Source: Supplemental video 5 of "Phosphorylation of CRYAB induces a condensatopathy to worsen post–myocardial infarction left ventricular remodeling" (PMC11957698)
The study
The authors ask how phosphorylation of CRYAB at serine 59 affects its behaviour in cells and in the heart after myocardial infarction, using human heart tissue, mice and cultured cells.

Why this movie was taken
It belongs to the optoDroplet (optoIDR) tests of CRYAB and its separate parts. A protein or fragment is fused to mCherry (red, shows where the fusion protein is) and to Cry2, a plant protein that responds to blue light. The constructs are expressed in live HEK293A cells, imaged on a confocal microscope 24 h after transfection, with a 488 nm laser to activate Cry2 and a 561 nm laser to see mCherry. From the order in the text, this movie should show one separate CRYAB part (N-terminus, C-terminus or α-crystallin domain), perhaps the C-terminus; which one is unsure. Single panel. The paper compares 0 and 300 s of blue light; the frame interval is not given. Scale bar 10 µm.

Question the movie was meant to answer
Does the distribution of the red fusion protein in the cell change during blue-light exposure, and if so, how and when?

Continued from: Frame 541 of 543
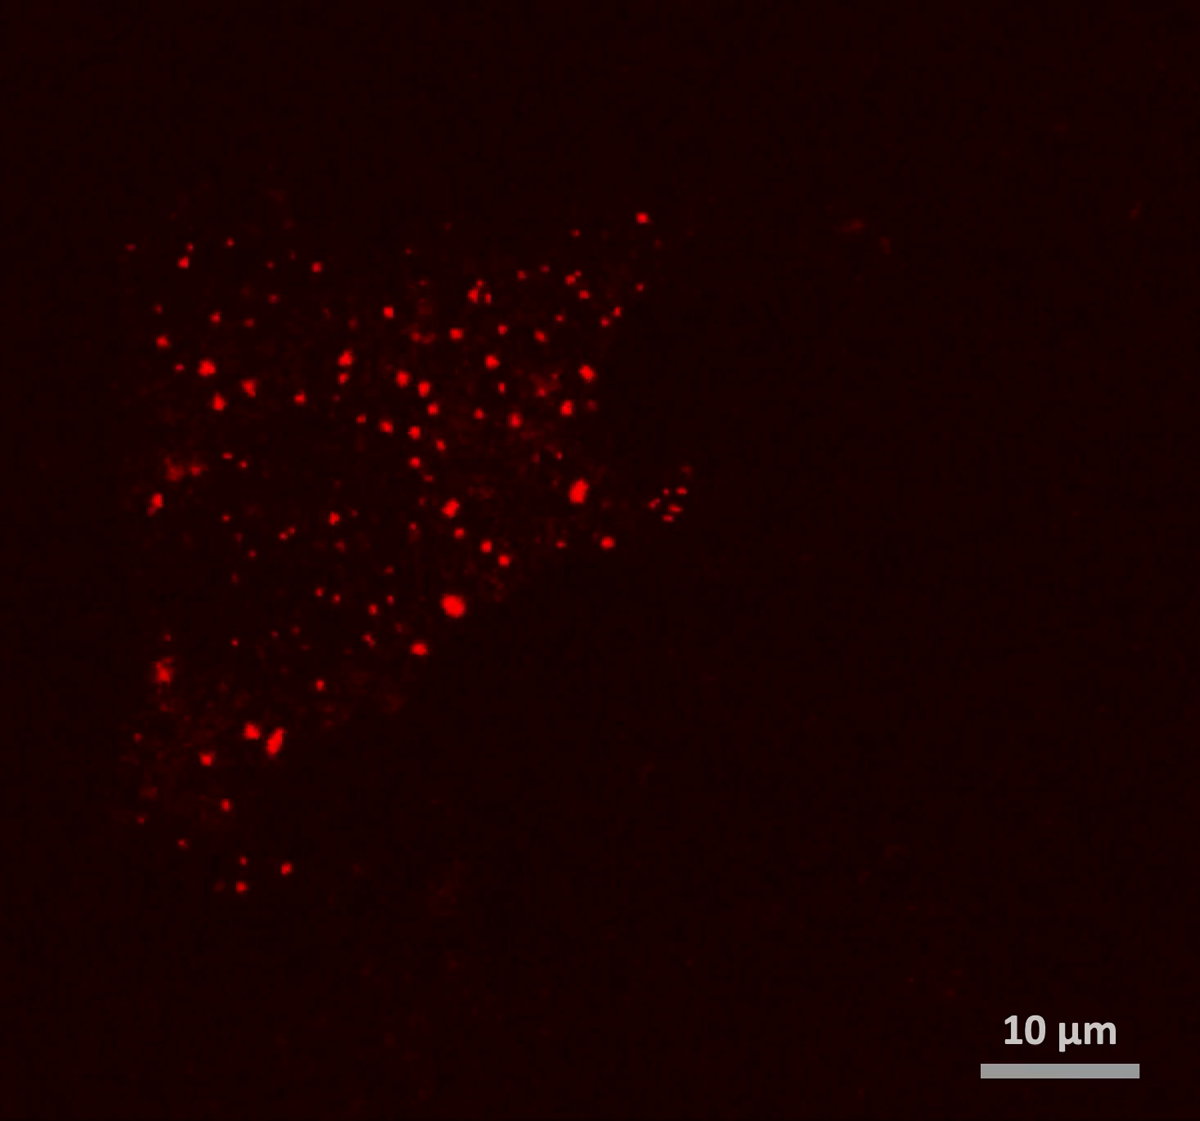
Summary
The cell expresses a CRYAB fragment fused to mCherry and Cry2. In other work, blue light makes Cry2 self-associate, raising the valence of its partner and promoting condensation if the partner also attracts itself. Times assume 543 frames evenly span 300 s.

Until about frame 110 (~60 s), the cell kept the fusion dispersed, more in the cytoplasm than in the probable nucleus. The cytoplasm then coarsened gradually, and lasting compact puncta appeared by frames 127–153 (~70–85 s). By frame 225 (~125 s), about 60 filled the cytoplasm and its extensions. Their number rose to about 100 by frame 293 (~160 s) and then stayed there. Dispersed mCherry kept falling longer, to about half its level before clustering by around frame 430 (~235 s), then levelled off. The cytoplasm's average signal did not fall, so this is redistribution rather than bleaching. Later, assemblies mainly grew, moved and rearranged. Some probably merged and the largest reached about 1.5 µm, but other pairs touched or neared each other and separated. Movement in depth makes individual mergers and exact counts uncertain.

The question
Yes, the distribution changes: the cell converts dispersed fusion protein into cytoplasmic puncta during the exposure. Frame 1 shows the dispersed state, frames 127–153 the first puncta, frame 225 widespread clustering, frame 293 the plateau in number, and frames 367–541 larger, rearranging bodies. The movie answers whether and roughly when clearly, although seconds are estimated because the interval is unknown. It answers how only partly. Nucleation followed by recruitment fits well; merger contributes less clearly, and few mergers are secure. Two other recordings from the study (videos 4 and 6, constructs not identified here) also develop puncta over time, so the change is not peculiar to this cell. Without identified Cry2-only and unilluminated controls, neither the fragment's contribution nor light dependence is established. With no recovery test, liquidity is unproven. Which fragment this is also remains uncertain.

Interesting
1. Contacts had mixed outcomes. The large body at the margin between the nucleus and the short projection went from two lobes to one joined body (frames 485–541), but its outline alternated between oblong and plump, so rounding is not secure; other pairs separated. Assemblies may be viscous or adhesive. Confidence is moderate to low; fast volumetric imaging and photobleaching recovery would test this.

2. Puncta number levelled off at about frame 293, while dispersed protein kept falling until about frame 430. The cell may nucleate assemblies in a limited window and then feed them by recruitment. I am fairly sure of the order, less of the cause, because puncta below the detection limit and outside the plane are missed. Volumetric counts at several light doses and expression levels would test it.

3. The short projection's puncta drew together and ended about 2 µm nearer the cell body, mostly after frame 343, while specks outside the cell did not move. This suggests retraction, which could be ordinary motility, a response to light, or an effect of clustering. The shift is clear, but retraction is only probable because the membrane is unlabelled. Test with a membrane marker in illuminated cells with and without the construct, and in unilluminated cells.

